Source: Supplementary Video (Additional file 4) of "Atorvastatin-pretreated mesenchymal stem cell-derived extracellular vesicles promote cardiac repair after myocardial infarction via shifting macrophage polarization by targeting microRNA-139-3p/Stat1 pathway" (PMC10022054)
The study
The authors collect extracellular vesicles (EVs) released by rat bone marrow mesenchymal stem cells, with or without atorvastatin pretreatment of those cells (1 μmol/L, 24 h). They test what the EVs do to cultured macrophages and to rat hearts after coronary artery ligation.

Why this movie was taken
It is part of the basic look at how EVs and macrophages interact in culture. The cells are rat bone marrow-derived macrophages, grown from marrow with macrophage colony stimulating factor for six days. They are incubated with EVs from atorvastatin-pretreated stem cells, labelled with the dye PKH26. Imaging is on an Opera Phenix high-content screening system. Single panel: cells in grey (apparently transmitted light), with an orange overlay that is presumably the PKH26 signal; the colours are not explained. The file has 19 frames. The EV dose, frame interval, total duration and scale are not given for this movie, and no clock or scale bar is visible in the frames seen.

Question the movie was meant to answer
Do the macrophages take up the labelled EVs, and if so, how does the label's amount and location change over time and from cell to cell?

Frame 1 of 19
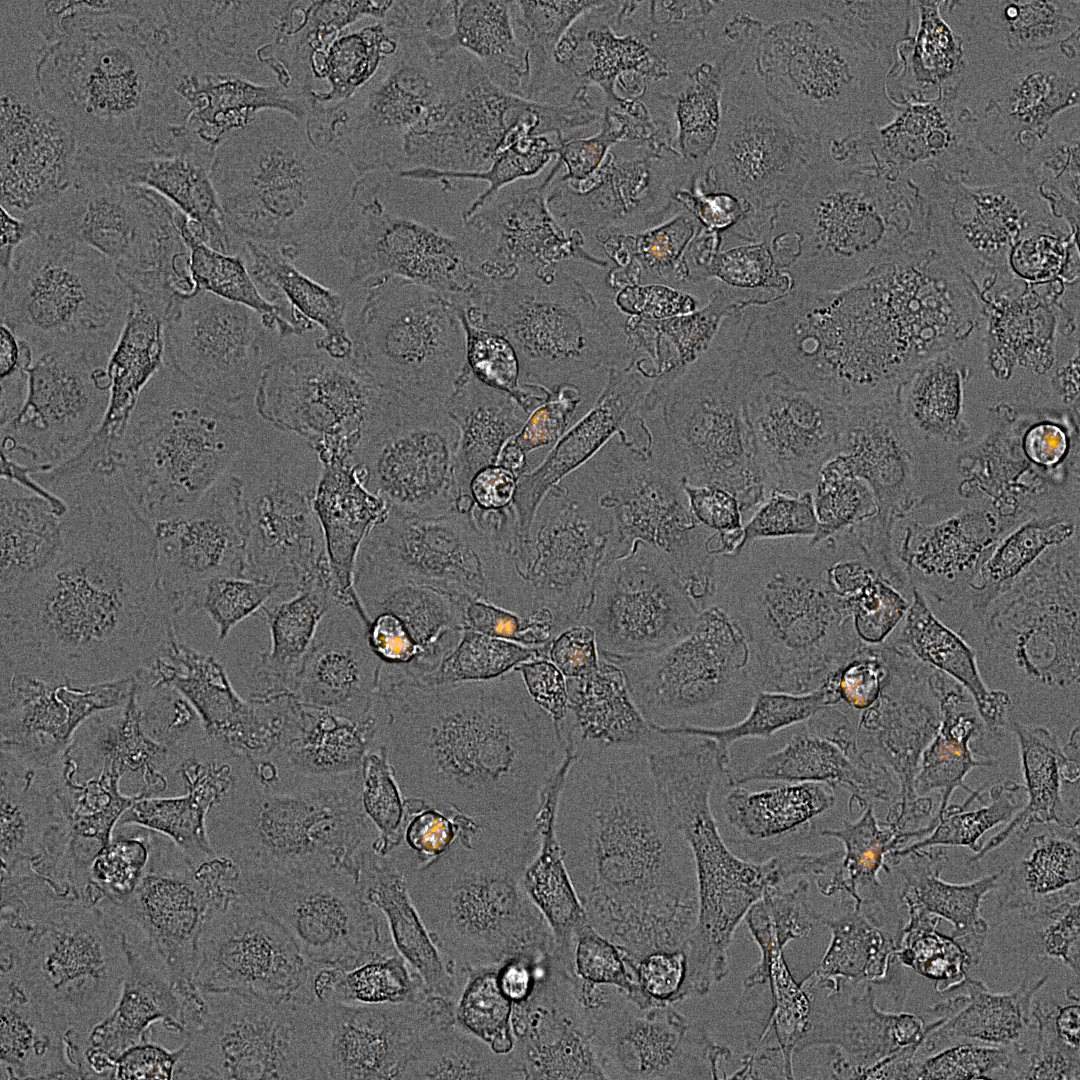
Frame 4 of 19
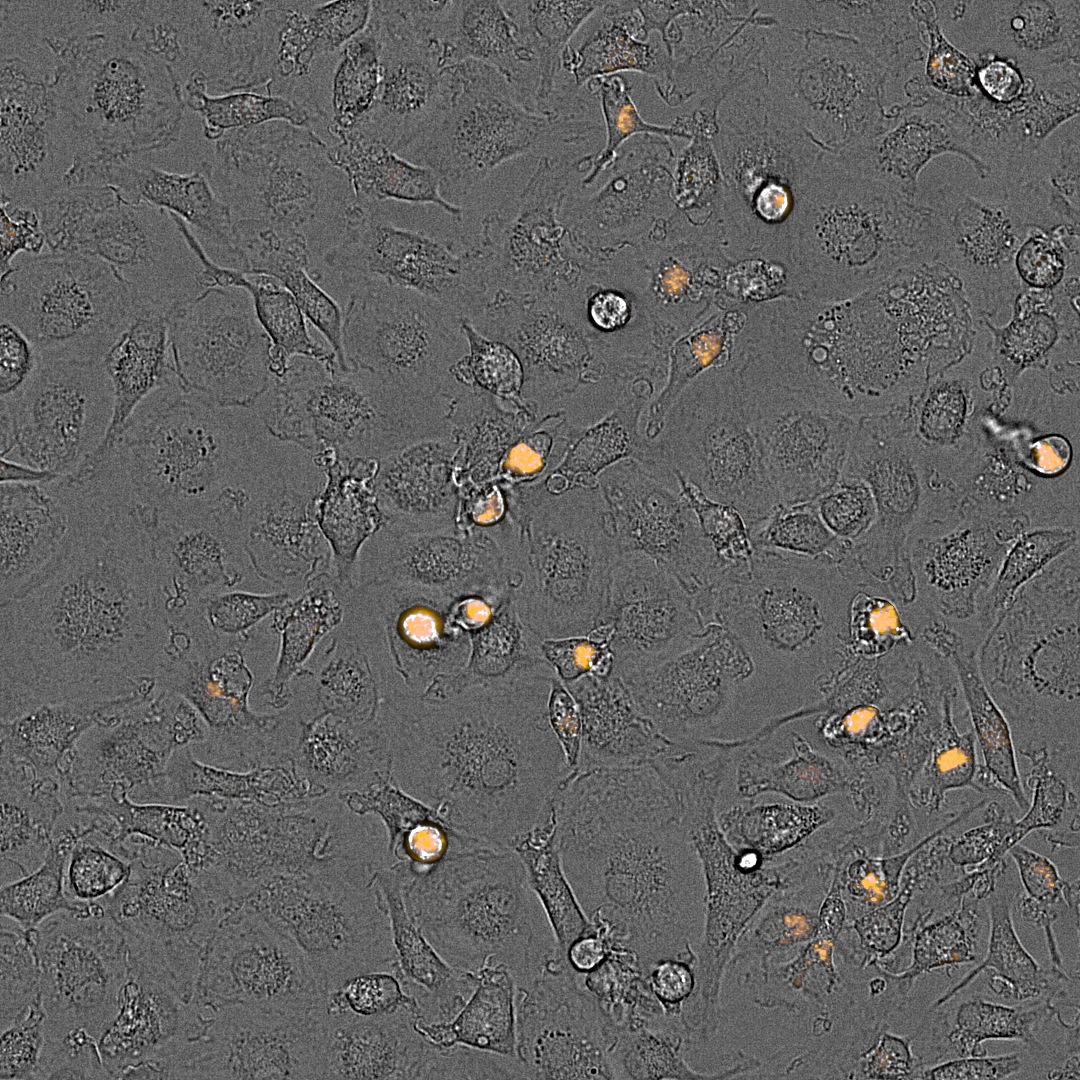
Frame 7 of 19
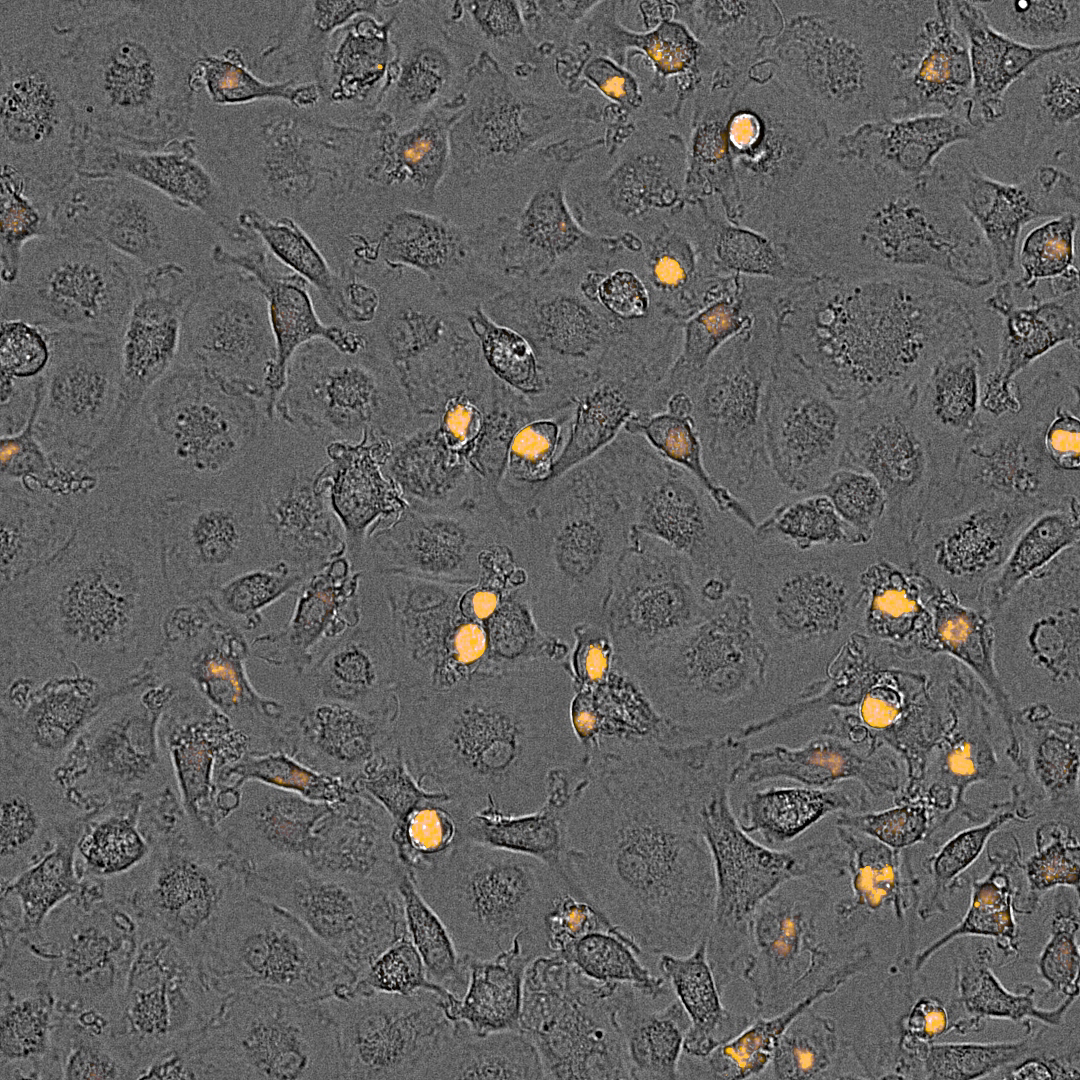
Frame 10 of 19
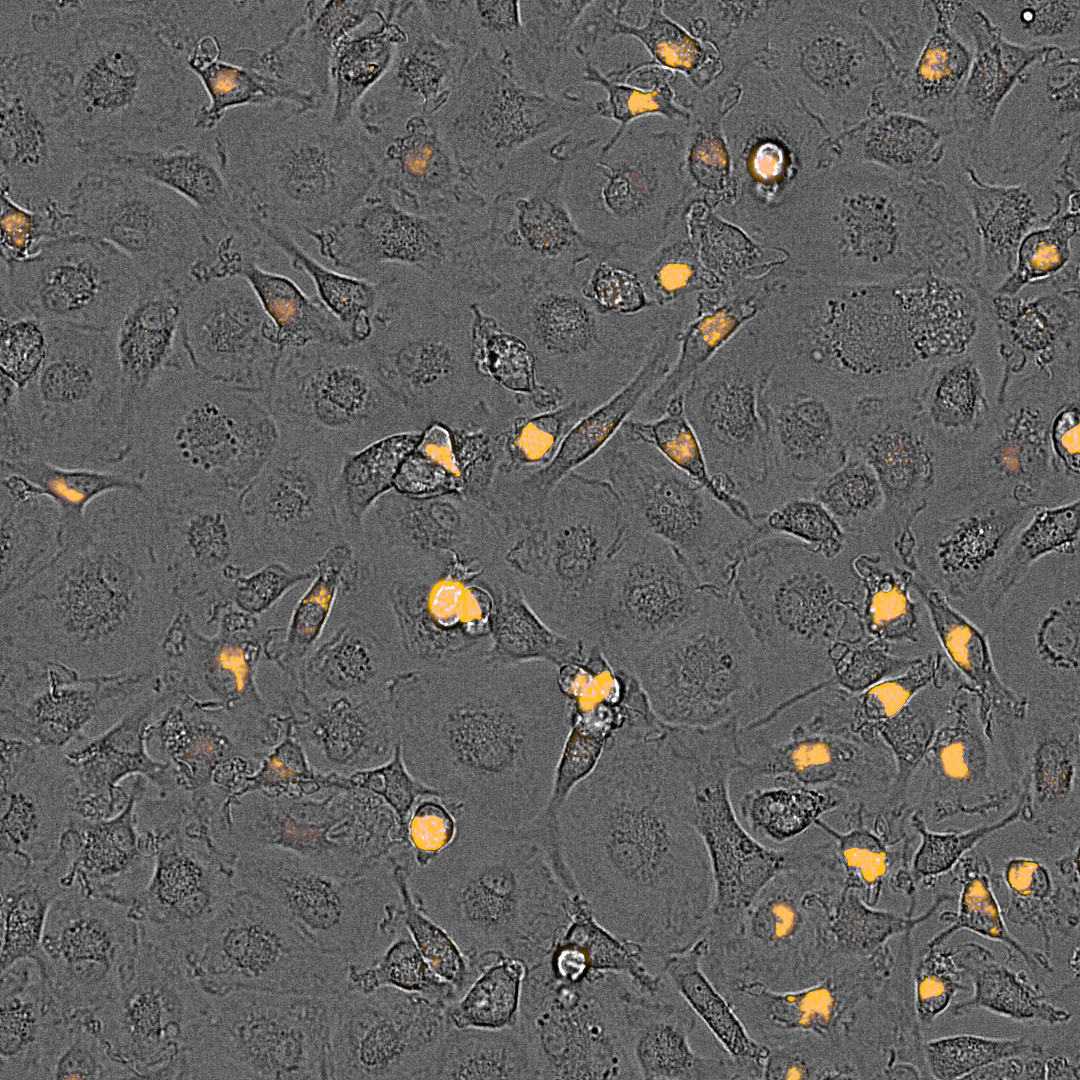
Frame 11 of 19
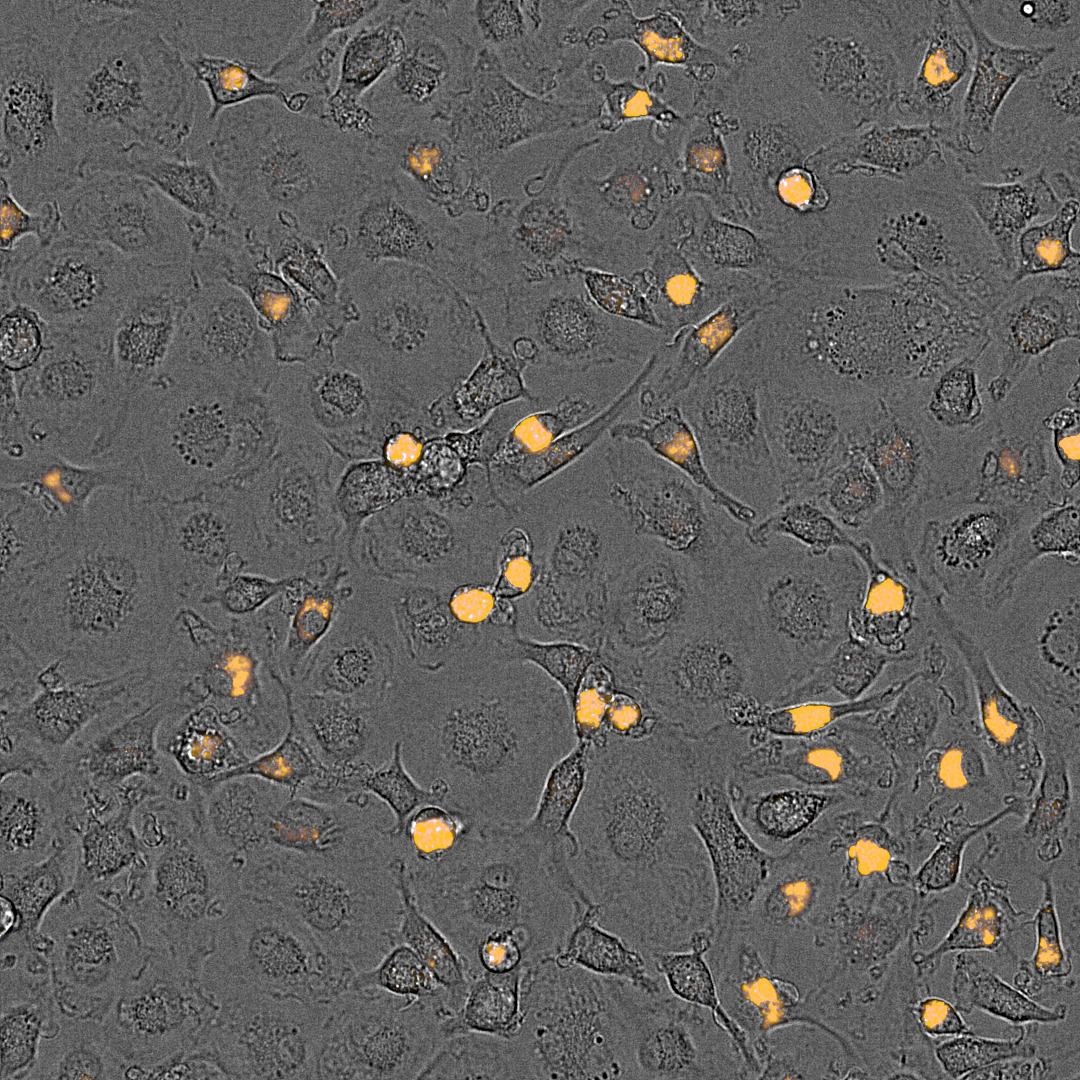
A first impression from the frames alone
A macrophage seems to lay out a long process toward the cluster, and its body follows about ten frames later. Frames: in frames 2 to 10 a thin process runs from a loaded, mostly compact cell toward the central cluster while the body hardly moves. By frame 11 a loaded spindle body lies along that line. By frames 14 to 15 it has reached a small round cell in the cluster, with a long tail now on the same line. Knowledge: macrophages usually advance with a broad front; a process followed by body translocation resembles the two-step migration of neurons. Inference: the process may be a stable track or probe, or the body may follow a cue from the round cell. The notes treat only the migration from frame 11 on. Process ownership is uncertain, because an unlabelled spindle body lies on the line in frame 1.

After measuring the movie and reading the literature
Long "probe" is probably a neighbour's leftover tail
The thin line that seemed to be a macrophage feeling its way before moving was already there as part of another, unlabelled cell and it shortens over time, so this one event does not show a cell laying out a process and then following it.

The first reader proposed that a dye-loaded macrophage laid out a thin process toward a cluster and that its body followed about ten frames later, as in neurons. This is one event in one movie. The decisive test, a membrane marker showing who owns the process, does not exist here, and my numerical substitute failed its positive control. What follows on ownership is therefore judged from images.

The line and the movement are real. The process is present in 9 of 9 frames from 2 to 10, well above shifted controls. The loaded cell barely moves until frame 10, drifting slightly away from the cluster, then jumps 83 px and covers about 180 px by frame 14.

The link between them is not supported. In frame 1 the line is already the thin end of an unlabelled spindle cell. In frame 2 that body is gone and a flat unlabelled cell lies beside the loaded cell. By eye the process meets this flat cell in 5 of 9 frames and is ambiguous in 4; frame 3 shows a branch that may join the loaded cell. The free end does not advance toward the cluster. Where it can be measured, in 7 of 9 frames, it shifts from about x = 653-676 to 710-735, back toward the flat cell, at four thresholds. This is how a trailing tail behaves. That the flat cell is the former spindle is my inference across one large frame gap.

When the loaded cell moves, it has a blunt, ruffled front in frames 11-12, and its long tail appears behind it later. Old line and new tail are about 9 px apart, so a shared gap between flat cells fits about as well as a shared fibre. A neighbouring spindle runs up and down another gap and shows a one-frame lag between process and body. So process-before-body movement may occur, but that is ordinary elongated crawling as far as can be seen. Guidance by gaps and attraction by the round cell remain untested.

The source passages read treat the movie only as EV uptake, and Figs 1, 3 and 5 show no cell movement. Long macrophage tails and retraction fibres are known; two-step migration is described in neurons. I put the tail explanation at about 70% and the first reader's at about 15%. Little of interest remains.

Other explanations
(1) The loaded cell owns the process and follows it with delay (first reader): about 15%. For: the frame 3 branch, routes in frames 4 and 6, approximate collinearity. Against: the line predates it as part of an unlabelled spindle, it shortens, and the loaded cell drifts the other way until frame 10. A process that first shortens is not 'laid out', even if this cell took it over.
(2) The line is the edge or overlap of large flat cells: about 10%. For: it runs where flat-cell outlines meet. Against: it is continuous with a spindle body in frame 1 and is as dark as other processes.
(3) Another cell or shared ownership: about 5%.
Compatible additions, not separable here: the old fibre as a track, the gap as a corridor, or a cue from the round cell. A neighbouring spindle both approaches and leaves the cluster (1 cell), which does not favour steady attraction.

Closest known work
PMC4848558 (opened, passages) is nearest: it restates that macrophages lacking RhoA and RhoB move their bodies but keep exceedingly long trailing ends because retraction fails. Same: a long tail behind a moving macrophage. Differs: knockout cells in chemotaxis; Rho was not examined here. PMC9786993 (opened, passages): migrating cells leave long thin retraction fibres; differs in its migrasome focus. PMC7490296 (opened, passages): neuronal leading-process extension then somal translocation, the claimed pattern. PMC3653827 (opened, passages): random 2D movement of mouse bone marrow-derived macrophages; the passages read do not describe process-first movement. What is left as new: nothing established; only the untested corridor idea.

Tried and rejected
Growth of the process toward the cluster: rejected, the end retreats at all four thresholds in the 7 of 9 usable frames, allowing for small overlaps between late frames. Drift or display artefact: rejected. Numerical ownership by ridge routing: run, 6 to 2 with 1 tie for the unlabelled cell, but discarded because the control failed. Process-first habit elsewhere: 1 unlabelled spindle reaches the cluster with a process in frame 8 and has its body there in frame 9, a one-frame lag; this shows that process-before-body movement can occur in this culture, and counts mildly for the first reader, but not with a ten-frame delay. The automatic trace in frames 11-13 follows the body outline and was not used as a process position.

